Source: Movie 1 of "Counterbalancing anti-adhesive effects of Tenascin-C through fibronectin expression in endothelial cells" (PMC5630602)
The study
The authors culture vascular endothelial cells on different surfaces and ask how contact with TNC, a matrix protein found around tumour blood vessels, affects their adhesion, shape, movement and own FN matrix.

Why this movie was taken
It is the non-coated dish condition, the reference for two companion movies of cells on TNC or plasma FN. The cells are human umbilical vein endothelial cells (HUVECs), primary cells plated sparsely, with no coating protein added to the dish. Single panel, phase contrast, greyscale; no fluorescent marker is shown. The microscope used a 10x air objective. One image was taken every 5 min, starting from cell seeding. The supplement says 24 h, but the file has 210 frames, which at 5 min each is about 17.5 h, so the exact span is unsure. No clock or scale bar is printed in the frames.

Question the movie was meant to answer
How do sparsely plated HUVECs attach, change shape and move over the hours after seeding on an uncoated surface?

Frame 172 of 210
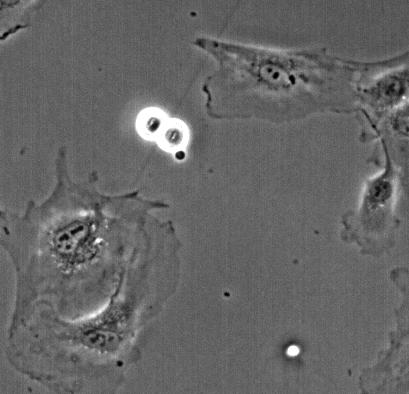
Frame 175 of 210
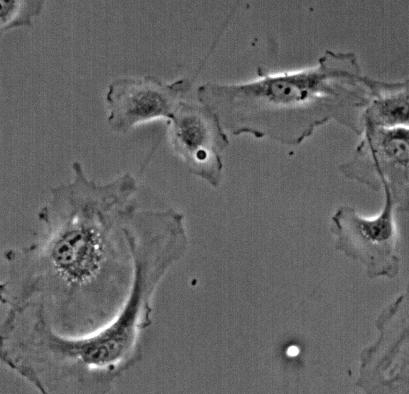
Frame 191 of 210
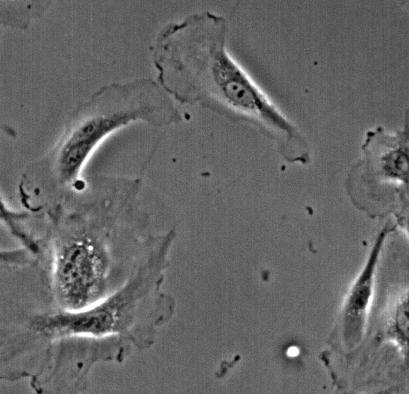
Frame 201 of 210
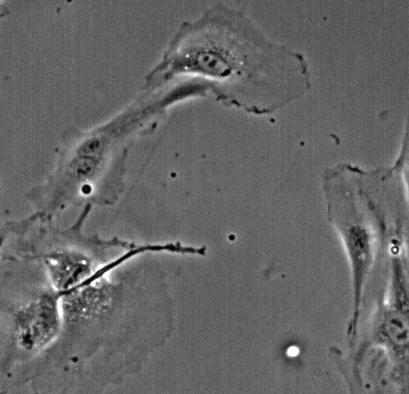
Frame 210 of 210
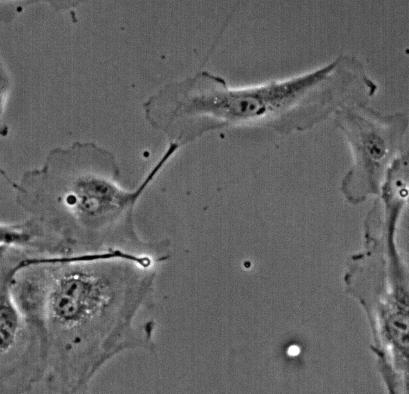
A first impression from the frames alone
Daughters separate on a long bridge, return, and then behave as one two-nucleus cell. Seen: two spheres (172) re-spread (174-175), crawl apart on a thin bridge with a dark node (180), touch again (186), then share one crescent (191-192), one long band (198-201) and finally one front and one tail (210), with the nuclei adjacent and no visible boundary. Established: regression of an uncut bridge gives binucleate cells, usually soon after furrowing. Inference: the bridge was never cut and reopened after the daughters had already re-spread and polarised separately, an unusually late merger. Close overlap of two separate cells remains the alternative.

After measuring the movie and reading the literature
Two daughter cells part, then seem to merge
In one division, two daughters of a blood-vessel cell spread and crawled apart on a thin thread, then came back together about 75 minutes after the split and moved as what looks like one cell with two nuclei, though no label proves that they joined.

The decisive tests, a dye-transfer, membrane or midbody label, cannot be run on this unlabelled movie, and the case rests on one division: 1 of 6 seen across five movies.

A dividing cell either completes the cut between its daughters or fails and becomes binucleate. Here one division appears to do the second after seeming to have done the first. The mother has one nucleus and a debris bead, which labels one daughter. It furrows at frame 172, and within three frames both daughters are flat with their own ruffling edges. They crawl apart until their nuclei are 103 px apart at 181, roughly 60-67 um, on a tapering bridge with a dark node. The bridge thins to a faint thread, visible almost until the cells touch at 184; its continuity is not resolved. At 186 a bright halo still divides them. At 187 it is gone, and at 188 one ruffling edge surrounds both nuclei. In 21 of 21 frames measured over the last two hours the nuclei stay within 40 px, while the body becomes a crescent, a band, a triangle, then one front and one tail.

The bright ridge between the nuclei was 60-76 at contact and had a median of 18 afterwards, against 132 and 95 in touching non-sisters and 127 in sisters on tenascin-C. Against this, frame 182 reads 27 although the bodies are apart, and the last four frames read 41-49, near the control minimum of 54. A dark line between the nuclei at 195-206 could be a membrane. The paper's Fig 3a '17 h' panel, apparently this field mirrored and probably later, shows the bead-bearing body beside another across a bright line: a neighbour or the other daughter. None of 5 divisions in companion movies merged, but only one was followed long and clearly.

The observation is confirmed; the interpretation is partly supported. A binucleate cell is likely (70%); an uncut bridge that reopened is inference (58%); its cause is untested.

The paper does not report it and excludes dividing cells from tracking. The phenomenon is known: fibroblasts on soft gels stay joined by midbodies, then fuse (PMC4571092), and hepatocytes regress late (PMC11090133). What remains new is a single apparent case after full re-spreading and a long excursion in an untreated endothelial cell, given a report that late stages resist regression (PMC5823655).

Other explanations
1. Two separate sisters tightly overlapped or joined, moving together (about 30%). For: HUVECs overlap strongly; phase contrast loses thin borders; dark line at 195-206; Fig 3a panel. Against: no second edge or independent protrusion seen from 188 on; barrier median 18, against 95-132 in touching control pairs.
2. Abscission completed, then true cell fusion (about 10%). For: the thread is faint before contact. Against: no marker supports it, and an uncut bridge is simpler (inference).
3. Mother already binucleate, or a passing cell taken for a daughter (under 2%). Against: one nucleus at 164-166, and the bead marks one daughter throughout.
4. Debris bead obstructing abscission (a possible cause, about 2%). Fibres are reported to do this (PMC4891019, abstract only). Against: the bead sits at the far edge of one daughter, not in the bridge.
5. Editing or focus artefact (about 1%). Against: nuclei and bead can be followed frame by frame, and neighbours move smoothly through 184-189.

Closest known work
Nearest, opened: PMC4571092 (passages). Primary human dermal fibroblasts on soft fibronectin gels stay linked by midbodies for extended periods; midbodies become unstable and the daughters fuse into binucleate cells; imaged every 5 min for 3-5 h. Same: late merger after a long bridge in non-transformed human cells. Differs: fibroblasts, soft gel, mitotic shake-off; on hard gel they divided. Left as new: a single apparent case in an untreated endothelial cell on an uncoated dish, after full re-spreading and a roughly 60 um excursion.
- PMC5823655 (passages opened): human BJ fibroblasts; migration pulls bridges apart; regression is said to occur only before late furrow ingression; binucleate cells move as single units. Differs: the outcome is separation, and its late stages resist regression.
- PMC11090133 (passages opened): human hepatocyte organoids become binucleate by late regression when the membrane loses the midbody. Differs: no crawling apart and return in the passages read.
- PMC4891019 (not opened): chrysotile fibres cause abscission failure and regression.
- PMC8835708 (not opened): multinucleated endothelial cells in human aorta.

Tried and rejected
Automatic bright-sphere detection for divisions gave mostly floating debris and attaching cells, so candidates were checked by eye, not all of them. The movie 5 crop at 250-275 was misplaced and shows empty ground. Matching Fig 3a '17 h' to a movie frame to learn the later fate failed. The barrier test cannot by itself show shared cytoplasm (27 at frame 182). Literature searches for sister-cell fusion or binucleation in HUVECs found no closer case; the search covers titles and abstracts only.

